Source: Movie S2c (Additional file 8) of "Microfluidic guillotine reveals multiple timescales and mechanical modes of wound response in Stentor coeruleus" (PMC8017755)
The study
The authors cut Stentor cells in two with a microfluidic "guillotine", follow how the fragments respond and heal over seconds to hours, and use chemical treatments to ask which cell components take part.

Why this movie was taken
It is part of a set filming the cilia of the membranellar band, the dense band of cilia around the anterior of the cell used for feeding, in untreated and chemically treated cells, before and after wounding. This cell is unwounded and was treated with nickel chloride (25 µM NiCl2 in spring water for 5 h). It is a single greyscale transmitted-light view of part of one cell, with no fluorescent marker. According to the methods, cilia were filmed with a 20x objective at 5000 frames per second. The printed clock runs from 0.2 to 199.6 ms, so the movie covers about 0.2 s of real time, greatly slowed on playback. Scale bar 50 µm.

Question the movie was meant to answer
What do the membranellar band cilia of an unwounded cell do after NiCl2 treatment?

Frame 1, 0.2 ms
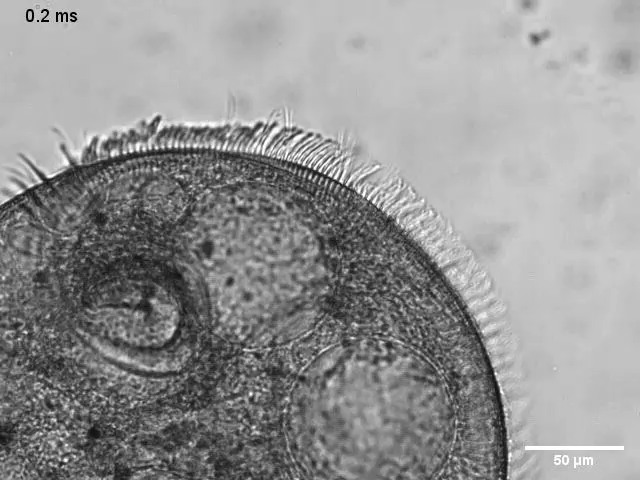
The membranellar band is Stentor's feeding organ: a row of membranelles, each a small plate of two or three rows of closely packed cilia that acts as a unit, with the band spiralling at one end into the gullet (PMC7017328). In untreated cells, axonemal dyneins slide the microtubule doublets to bend each cilium, and neighbouring membranelles beat slightly out of phase, so metachronal waves run along the band and drive water and food toward the mouth. Nickel ions are known to impair ciliary motility in ciliates, probably through axonemal dynein, so the test is whether 5 h in NiCl2 has stopped, slowed or disorganised this beat. Measured Stentor membranelles beat at about 16–21 Hz (PMC7017328) and can reach about 30 Hz, so at 20–30 Hz 0.2 s would hold several full strokes.

At the start, the cell has kept its band: cilia reaching roughly 13–18 µm beyond the cell surface line the rounded margin, and fine regular striations just beneath them probably mark their bases and rootlets. The curled, dark-rimmed structure deeper in is probably the oral pouch or gullet, and the large round compartments are probably vacuoles. Nickel has therefore not stripped the cilia. Their posture varies, leaning together along the crest but standing as separate spikes near one end; this could reflect beat phase, arrest at different positions, or viewing angle. A single instant cannot show whether they are moving.

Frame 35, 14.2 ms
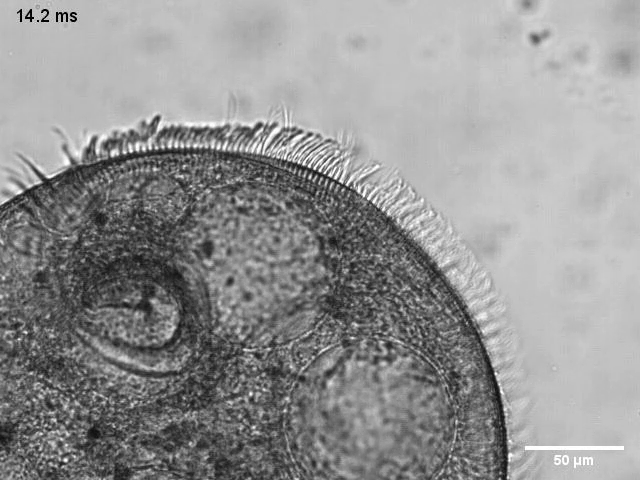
Most of the membranellar band is still over these 14 ms, so its cilia are not beating at their normal rate. At 20–30 Hz this interval would cover roughly a third of a beat cycle, enough for many membranelles to sweep through a large angle and for the metachronal pattern to shift along the band. Instead, the leaning cilia along most of the crest and down the far flank hold their angles, with no clear stroke or travelling wave. Only a few separate cilia change slightly: the spikes at the end nearest the oral pouch and the thin tips standing above the shoulder shift by about a micron.

This makes arrest at different positions, or viewing angle, a better explanation than normal beat phase for the uneven postures noted earlier. Nickel has probably blocked the dynein-driven sliding that bends the axonemes, leaving most cilia attached but inactive, though the movie cannot show the molecular target. A very slow beat, a brief pause, or weak activity in a few cilia remains possible.

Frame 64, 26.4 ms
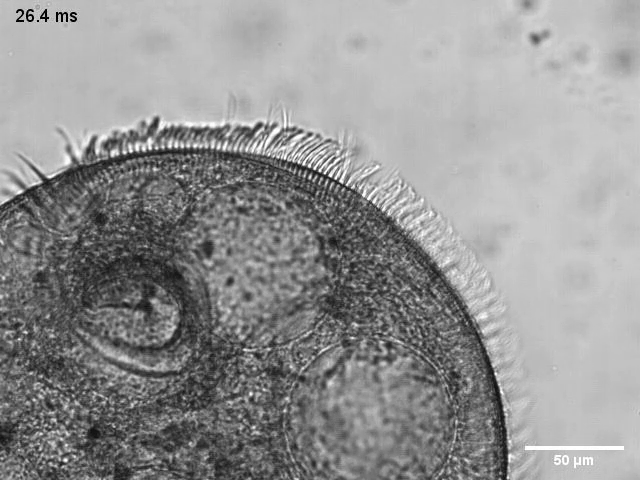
Most of the membranellar band stays arrested, but a few cilia near the oral pouch are bending slowly. By 26.4 ms, membranelles beating at 20–30 Hz would have gone through roughly half to four-fifths of a cycle. Instead, the leaning cilia along most of the crest and the far flank keep the same angles, with no stroke and no metachronal wave passing through. A normal-rate beat is therefore unlikely.

At the pouch end, a curved cilium has leaned about 2 µm toward the crest since the start, while a fine spike further toward the pouch has leaned a similar distance the other way. Because these neighbours move in opposite directions, a shared current or cell movement is a poor explanation; weak dynein activity left by nickel, or separate elastic relaxation, fits better. At about 0.1–0.2 µm per millisecond these movements are far slower than a normal stroke. The specks in the water hold position, though they could be stuck to the chamber, and the cell margin and vacuoles keep their shape, so there is no sign of contraction.

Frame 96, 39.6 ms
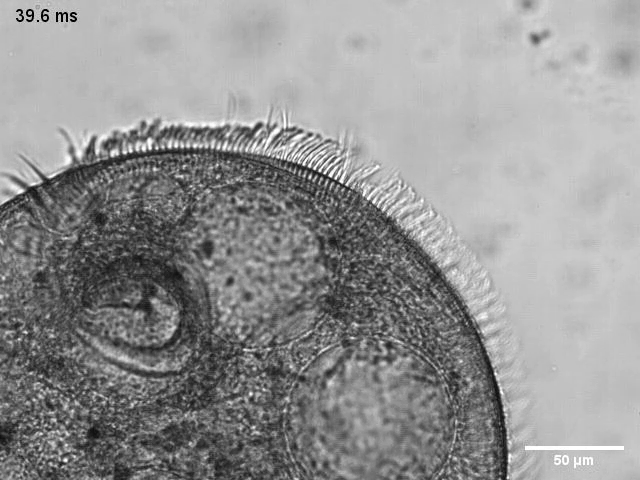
Almost a full beat period has now passed since the start (0.8–1.2 cycles at 20–30 Hz), and the membranellar band has still not made a normal stroke. Most membranelles along the crest and down the far flank keep their lean throughout the interval and no metachronal wave passes, so this is not a beat that simply returned to its starting position.

The slow movements toward the oral pouch are now clear. The curved cilium leans about another micron toward the crest, while the fine outer spike swings a further 2–3 µm the opposite way, and the tall tuft on the pouch-ward part of the crest fades and sinks toward its neighbours, probably by tilting out of focus. The cell margin and pouch outline beside them stay put. Movement in opposite directions argues against passive sway in a shared current, so nickel has probably left weak axonemal bending in some cilia, although elastic relaxation of single cilia is still possible. "Strongly slowed" is safer than complete arrest here.

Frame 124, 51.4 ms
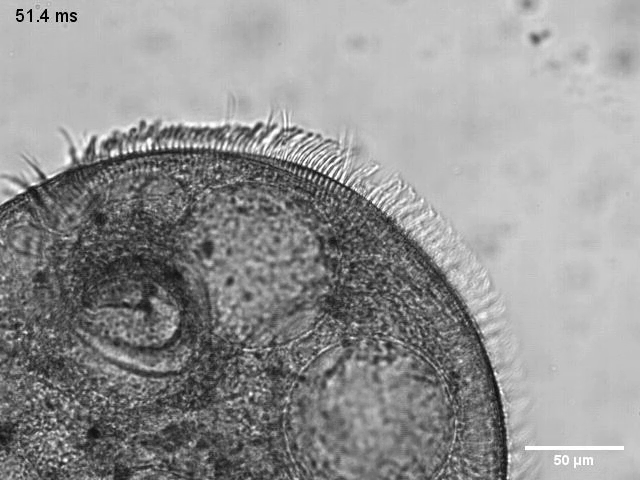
Most of the membranellar band still makes no stroke. By 51.4 ms, even membranelles beating at 20 Hz would have finished a full cycle, and at 30 Hz about one and a half. Most cilia along the crest and far flank keep their lean throughout, and no metachronal wave passes. This strengthens the case for nickel arrest of ciliary bending over a pause within a normal beat.

Residual motion continues in separate groups. At the pouch end, the fine outer spike leans a further 1–2 µm away from the crest, while the curved cilium's lean toward the crest slows to about half a micron. A dark, curled tip appears beside the sunken tuft on the crest, and where the shoulder meets the far flank the base of one membranelle or cilium begins to swing away from the crest. These events are local and separate, as expected if a few axonemes keep weak activity under nickel; relaxation of single cilia is not excluded. The oral pouch as a whole, the vacuoles and the cell margin stay in place, so neither contraction nor whole-cell drift is evident.

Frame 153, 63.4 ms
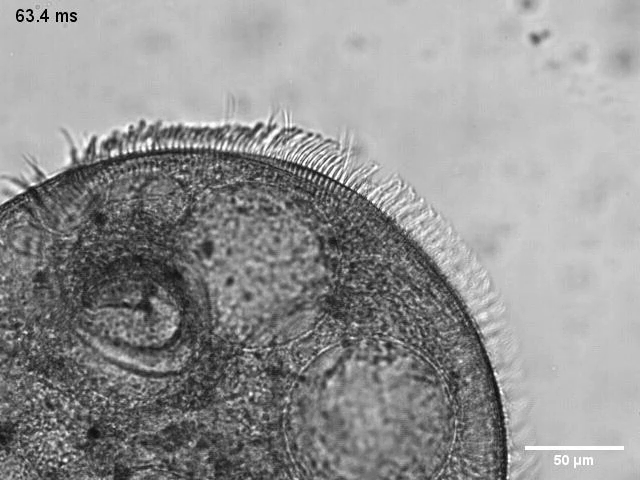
The membranellar band as a whole remains arrested, with no metachronal wave in this interval, but a few cilia keep moving slowly. By 63.4 ms, membranelles beating at 20–30 Hz would have completed about 1.3–1.9 cycles, yet most cilia along the crest and far flank keep the same lean. For these, the stillness now also counts against a much slower beat: at 5 Hz, a full-amplitude stroke would have covered about a third of its cycle and should have changed their angle.

The exceptions are local. At the start of the far flank, a slanting cilium or membranelle swings several microns away from the crest, crossing its neighbours. On the pouch-ward part of the crest, the curled dark tip begins to lift, and the upright spike nearest the oral pouch fades and appears to split, probably as its cilia tilt out of focus. The curved cilium has almost stopped leaning toward the crest. A slow bend made by one group while its neighbours stay still suggests weak, uncoordinated dynein activity rather than sway in a common flow. The cell margin, pouch outline and vacuoles stay put, so the cell shows no contraction.

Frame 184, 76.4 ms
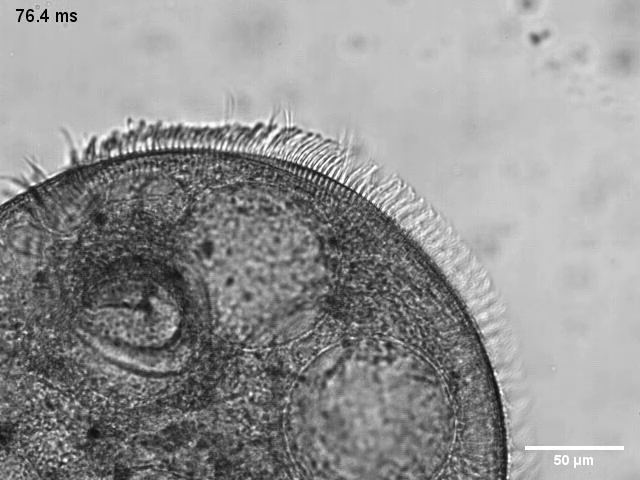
Most of the membranellar band remains arrested, but two small groups of cilia now bend by several microns. On the part of the crest toward the oral pouch, one dark tip lifts about 5 µm above its neighbours within roughly 8–10 ms and stays up. At the start of the far flank, the slanting profile completes a swing of about 8–10 µm away from the crest, crossing several neighbouring membranelles without moving them. It could be a membranelle or a cilium lying over the band.

These are real but isolated excursions, still short and slow beside a normal stroke, and no metachronal wave forms. Probably a few axonemes keep enough dynein activity under nickel to bend. The curved cilium near the pouch reaches the limit of its lean toward the crest at about 70 ms and pauses.

By 76.4 ms, a 20–30 Hz beat would have completed about 1.5–2.3 cycles, and even a 5 Hz beat nearly 0.4, yet the rest of the crest and most of the far flank keep their lean. The steady cell margin and vacuoles argue against contraction or whole-cell drift as the cause.

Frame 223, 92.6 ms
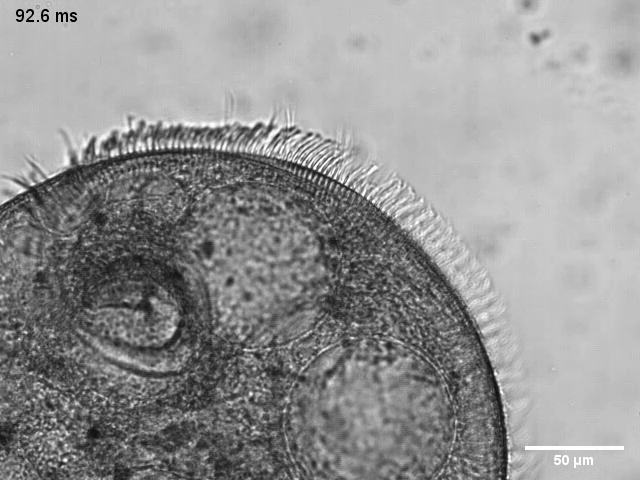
The membranellar band as a whole still makes no stroke, but some of its slow movements now reverse. The slanting cilium or membranelle at the start of the far flank swings back toward the crest, fading as it goes. Near the oral pouch, the curved cilium, which had leaned toward the crest, moves about a micron back. On the crest, the raised tip climbs a little further and peaks at about 88 ms. On the shoulder between crest and far flank, a pair of thin tips drifts gradually toward the crest by 1–2 µm over the interval.

Reversal makes simple one-way relaxation a poorer explanation for at least two of these groups and favours slow active bending that nickel has not fully blocked. They move at different times and in different directions, so no metachronal wave runs along the margin. The steady cell margin and vacuoles make whole-cell movement an unlikely cause.

By 92.6 ms, even a 5 Hz beat would have run nearly half a cycle. Most of the crest and far flank keep their lean, so residual bending is confined to scattered groups.

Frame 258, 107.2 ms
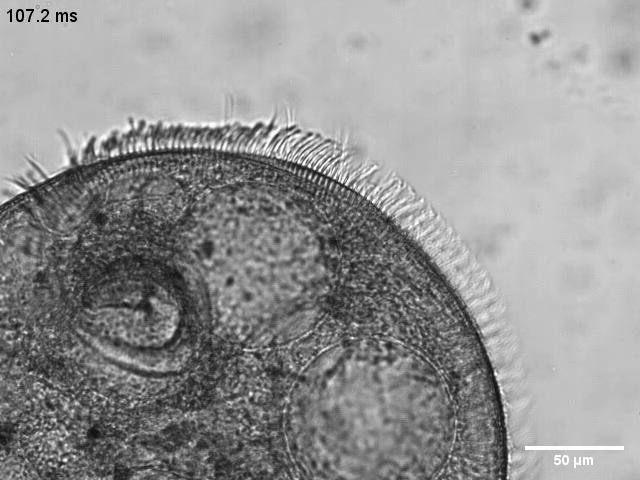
Most of the membranellar band stays arrested, but the scattered active groups keep moving. The slanting profile at the start of the far flank completes its return toward the crest, giving one slow out-and-back excursion. The curved cilium near the oral pouch moves back a further half-micron. The raised tip on the crest begins to sink and leans toward the pouch, and the pair of thin tips on the shoulder continues about a micron toward the crest. The fine spikes nearest the pouch fade and spread. These movements are not in step, and no metachronal wave passes along the margin.

Inside the presumed oral pouch, the dark texture along the wall facing the large vacuole has shifted slowly along the wall since the start and, by about 100 ms, nears its original pattern again, while the pouch outline stays fixed. Membranelles continue into the gullet in Stentor (PMC7017328), so this may be a slow beat of gullet cilia, although individual cilia cannot be resolved there.

By 107.2 ms, margin membranelles at 20–30 Hz would have completed about 2.1–3.2 cycles. The unchanged lean of most of them makes a full-amplitude beat at 5 Hz or faster very unlikely for those cilia, though not for every group.

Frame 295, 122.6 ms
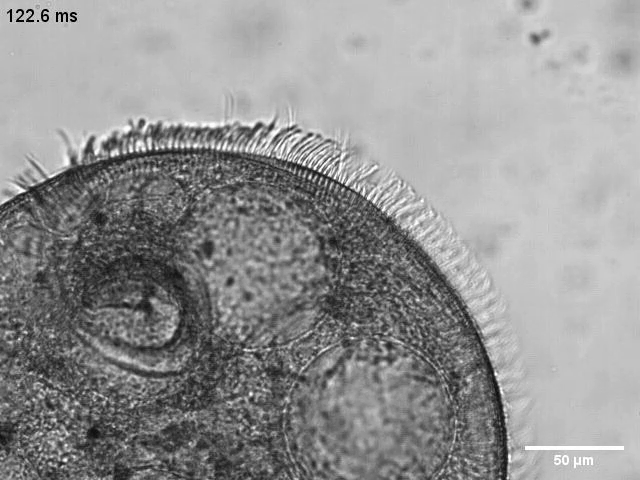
Most of the membranellar band remains arrested, with no metachronal wave over these 15 ms, while slow movement passes from one crest tip to its neighbour. On the pouch-ward part of the crest, the tip that had been raised keeps sinking and fading, and the next tip away from the pouch darkens and begins to rise. This could be two weakly active membranelles at different phases, but two tips are too few to show a wave.

The dark thin tuft on the shoulder leans slightly less than a micron toward the far flank, while the pair of tips further along the shoulder hardly moves. Near the oral pouch, the tall spikes and the curved cilium largely hold their lean, and only the fine spikes continue to change. The motion is therefore patchy as well as slow, which fits uneven nickel inhibition of axonemal bending.

By 122.6 ms, even a 2 Hz beat would be about a quarter through its cycle. Because neighbouring membranelles normally beat out of phase, some part of each still stretch should by then have been caught in mid-stroke. For most of the crest and the far flank a full-amplitude beat at 2–3 Hz now looks unlikely too.

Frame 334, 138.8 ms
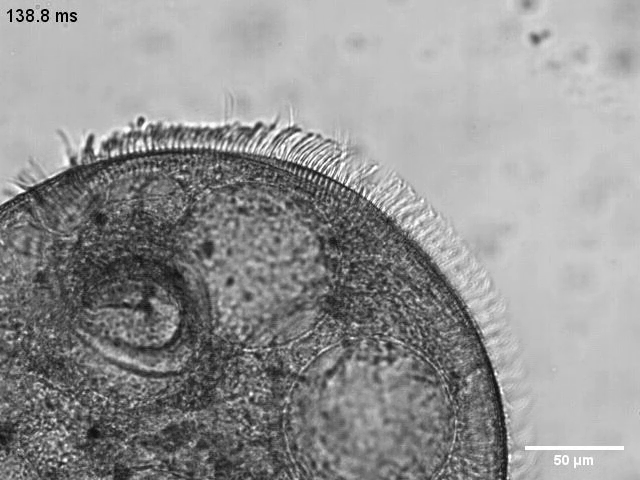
The membranellar band as a whole still does not beat, though a few groups of cilia toward the oral pouch keep weak motility. The upright spike there fades, looks shorter and changes its lean by 138.8 ms. Spikes like this could be bending or tilting out of the focal plane, so the apparent shortening is not evidence of shrinkage. On the adjoining crest, the tip that had been raised almost disappears among its neighbours while the next one rises further as a dark knob. The thin tuft on the shoulder leans nearly another micron toward the far flank.

The rest of the crest and the far flank keep their lean, although 20–30 Hz membranelles would by now have completed about 2.8–4.2 cycles, and no metachronal wave runs along the margin. Residual motion confined to a few groups fits incomplete nickel block of axonemal bending. Passive sway is less likely, because neighbouring cilia move in opposite senses while the cilia between them stay still. The pouch outline, the cell margin and the granules inside the large vacuole hold position, so whole-cell movement does not explain it.

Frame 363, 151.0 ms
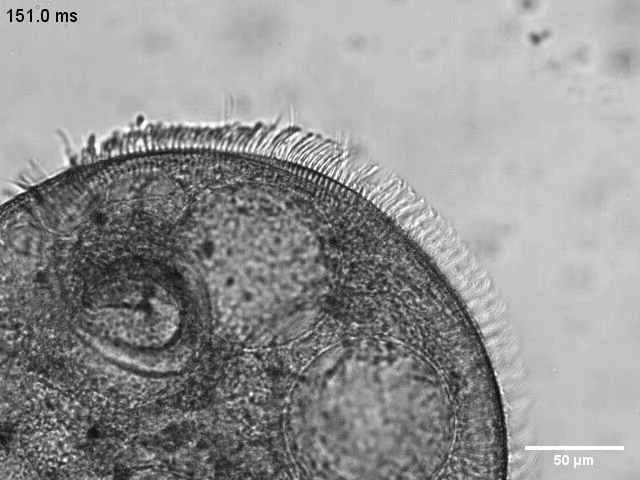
Most of the membranellar band stays arrested, but a stout spike at the pouch end of the crest starts to swing. Having leaned very slowly toward the oral pouch, it reverses at about 140 ms and moves roughly a micron toward the crest, its cilia beginning to separate near the base. The dark knob further along the crest keeps rising, and the thin tuft on the shoulder continues its slow lean toward the far flank. The upright spike nearer the pouch remains faint.

The membranelles on the far flank, where the cilia form a continuous fringe, keep the same spacing and lean throughout, and only their faint outer tips vary, by no more than the image noise. No metachronal wave passes along them or along the crest.

Membranelles beating at 20–30 Hz would by now have completed about 3.0–4.5 cycles. A pause would thus have to outlast several beats along most of the visible band, so sustained nickel inhibition is the more likely explanation there. The reversing spike suggests that the inhibition is incomplete in a minority of membranelles, which bend slowly and out of step.

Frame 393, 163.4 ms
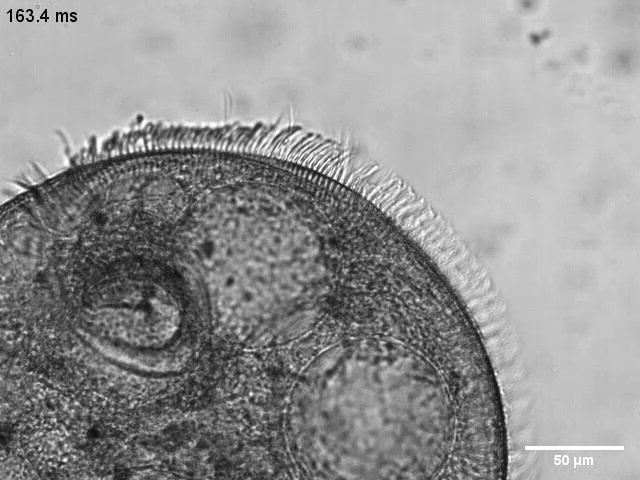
Most of the membranellar band remains arrested: the cilia along the quiet part of the crest and the far flank keep their lean, and no metachronal wave passes, although membranelles at 20–30 Hz would by now have completed about 3.3–4.9 cycles. At the end nearest the oral pouch, however, movement becomes clearer. The stout spike divides as its main shaft swings about a micron toward the crest and a shorter cilium or tuft separates from it on the pouch side. The curved cilium leans slightly back toward the pouch, and the spikes beyond it change their angle and come back into view. Movement in opposite directions over a few microns fits weak bending of individual axonemes better than sway in a shared flow.

The regular row of bases and striations beneath the quiet crest holds its spacing. The band therefore still looks structurally ordered at its base, which fits nickel blocking ciliary bending better than breakdown of the membranelles, though this view cannot resolve the axonemes themselves. The pouch outline, vacuoles and cell margin stay in place, with no sign of contraction.

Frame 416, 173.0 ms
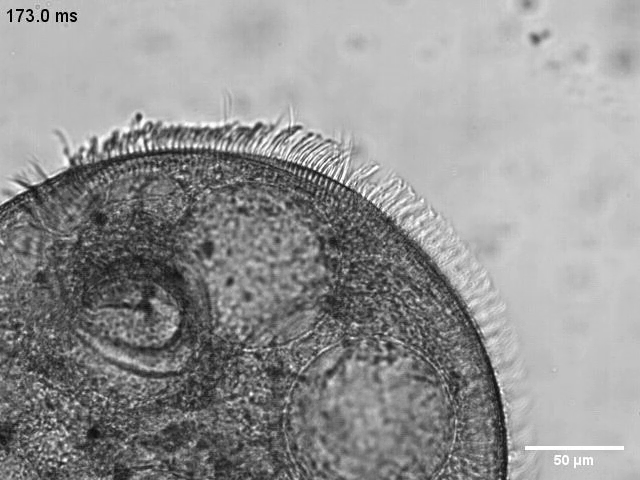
Most of the membranellar band stays arrested, while the pouch-end cilia continue to rearrange slowly. The membranelles along the quiet crest and far flank keep their lean with no metachronal wave, although at 20–30 Hz they would by now have completed about 3.5–5.2 cycles. The curved cilium leans about half a micron further back toward the oral pouch, the stout spike moves a similar distance toward the crest, and the short cilium between them begins to curl. The dark knob on the crest rises slightly further.

The oral pouch is not fully still inside either. Its outline, its central dark fold and the fan of striations leading toward it hold their positions, but the texture along the wall facing the large vacuole continues its slow shift. Over the recording so far this pattern has repeated about every 100 ms and drifted mainly in one direction along the wall, as a slow metachronal beat of gullet membranelles would. That would be about 10 Hz, well below the normal rate. Individual cilia cannot be resolved through the cytoplasm, so this remains tentative, but nickel may have slowed these cilia without stopping them.

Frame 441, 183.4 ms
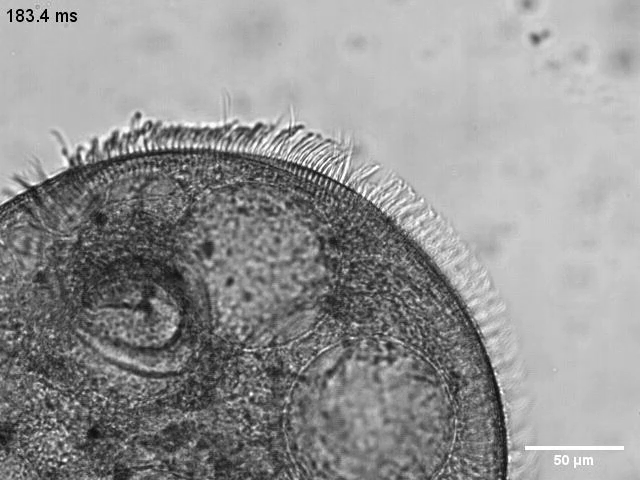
Most of the membranellar band still makes no stroke, but the cilia at the pouch end of the crest keep bending slowly. The curved cilium creeps about 1 µm further toward the oral pouch over these 10 ms while its base stays put. Since it had earlier leaned toward the crest, this continues a slow reversal and brings it slightly past its starting position. Beside it, the short cilium curls into a clear hook pointing toward the crest, so the two neighbours bend apart. On the crest, the dark knob rises slightly and the looped cilium next to it becomes more distinct.

The specks in the water barely move, and adjacent cilia bend in opposite directions. A shared current is therefore an unlikely cause, which favours weak residual dynein activity over passive sway, although slow elastic relaxation of single cilia remains possible.

The quiet crest and far flank keep their lean with no metachronal wave, although 20–30 Hz membranelles would by now have completed about 3.7–5.5 cycles. Nickel inhibition thus looks strong but uneven along the band.

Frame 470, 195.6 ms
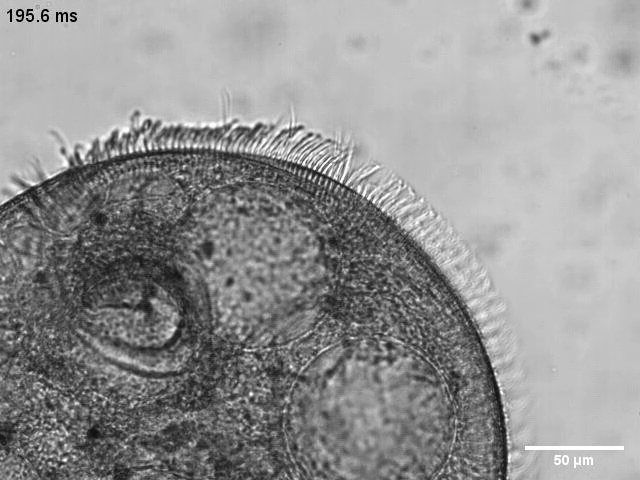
Most of the membranellar band stays arrested, but the pouch-ward crest is still changing. The dark knob rises and tilts a little toward the oral pouch, the looped cilium beside it lifts, and the hooked cilium at the pouch end bends further. The curved cilium moves another half-micron or less and reaches its limit on the pouch side at about 193 ms. Having leaned toward the crest until about 70 ms and then back, it has made one slow swing of roughly 4 µm, much slower than a normal beat.

By 195.6 ms, membranelles at 20–30 Hz would have completed about 3.9–5.9 cycles, yet the quiet crest and far flank keep their lean and no metachronal wave has passed along the margin. The NiCl2-treated cell thus keeps an orderly, ciliated band in which most cilia do not beat and a minority bend slowly and mostly out of step, probably because nickel blocks axonemal bending incompletely. Such a band could hardly drive a normal feeding current. Beats slower than 1–2 Hz, or longer pauses, lie beyond a 0.2 s recording, and this movie alone includes no untreated cell for comparison.

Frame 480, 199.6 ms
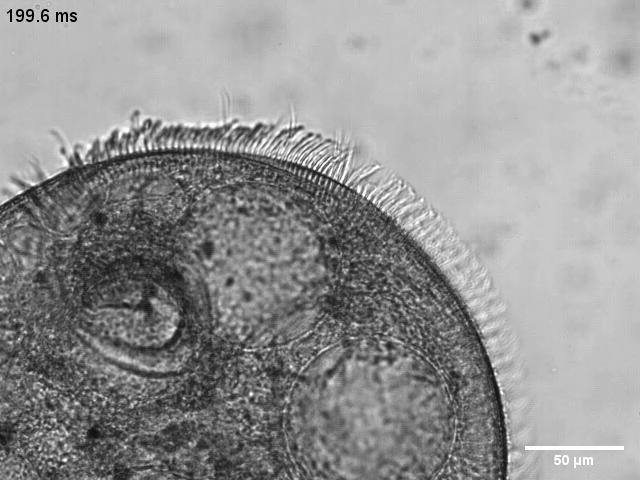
The membranellar band ends the recording attached, ordered and mostly not beating. Over these last 4 ms the curved cilium, the hooked cilium, the knobbed tip and the leaning membranelles on the crest barely change, as expected for such slow movement over so short a time.

Over the full 0.2 s, membranelles at 20–30 Hz would have completed about 4–6 cycles, yet no normal stroke or metachronal wave appeared along the visible margin. After 5 h in NiCl2, this unwounded cell therefore has a feeding band that is still along much of the crest and far flank, with scattered groups making slow excursions of a few to about 10 µm, some out and back. The wall of the oral pouch still shows a slow, directional rhythm at about 10 Hz, probably from gullet cilia. The band is strongly inhibited rather than fully paralysed. Direct inhibition of axonemal dynein is a probable cause, but the movie cannot separate it from reduced ATP supply or disturbed ionic control of beating, which could also slow cilia that remain in place. The steady cell margin and vacuoles show no contraction or gross disruption.

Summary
Stentor's membranellar band is a row of ciliary plates. Normally, dynein-driven microtubule sliding bends their cilia, and phase-shifted strokes form metachronal waves that carry food toward the mouth. After 5 h in NiCl2, this cell keeps an attached, regularly spaced band, but most of it makes no stroke. From 0.2 to 199.6 ms, enough for about 4–6 cycles at 20–30 Hz, cilia on the quiet crest and most of the far flank keep their lean to within a micron, and no wave passes along the margin. In the untreated cell of the same set, membranelles beat at about 30 Hz with a travelling pattern; other untreated Stentor gave 16 Hz (PMC7017328).

Scattered groups still move slowly. Near the oral pouch, a curved cilium leans 3–4 µm toward the crest until about 70 ms, then back past its starting position by about 193 ms. On the pouch-ward crest, one tip rises about 8 µm between 60 and 88 ms and sinks again by about 150 ms, while neighbouring tips rise later. At the start of the far flank, one cilium or membranelle swings 8–10 µm away from the crest and back between about 45 and 110 ms. Inside the presumed pouch, the wall pattern shifts mainly in one direction and repeats about every 100 ms. The cell margin, pouch outline and vacuoles stay steady.

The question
After NiCl2, the unwounded cell's membranellar cilia remain present but largely stop beating. A minority bend slowly, mostly out of step, and cilia in the gullet probably keep a slow beat. The movie clearly answers whether a normal 20–30 Hz metachronal beat persists on the visible margin: it does not.

Arrest is not complete: several movements reverse, and neighbours move in opposite directions, which argues against drift, shared current or simple relaxation. Beats slower than the recording cannot be excluded elsewhere, flow is not measured because the specks may be stuck or out of focus, and the target of nickel is not shown. Attributing the loss to nickel rests on comparison with the untreated movie, one cell each.

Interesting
1. The wall of the presumed oral pouch keeps a rhythm near 10 Hz while most of the outer band is still. Membranelles continue into the gullet in Stentor, so nickel may act less strongly there, or reach these cilia more slowly. I am fairly confident of the rhythm, although only two cycles fit in the recording, and less so that cilia cause it. Focusing on the pouch at several nickel doses and times would test this.

2. Residual motion on the outer band is patchy: moving groups sit beside still ones, from the pouch end to the start of the far flank. On the pouch-ward crest, neighbouring tips rise one after another, which hints at local phase order. Thin tufts above the crest and shoulder also drift, one about 2–3 µm toward the pouch and another about 3–5 µm toward the flank. Confidence is high for the motion and low for its cause. Seconds-long recordings would separate slow beating from relaxation; ATP-depleted cells would test passive sway.

3. Two round compartments, roughly 70 and 85 µm across, occupy the cytoplasm. They could be ordinary vacuoles, or swollen by disturbed water balance or stalled digestion. Confidence in any nickel effect is low. Tests could compare untreated cells, follow vacuoles during treatment, vary osmolarity and feed fluorescent particles.

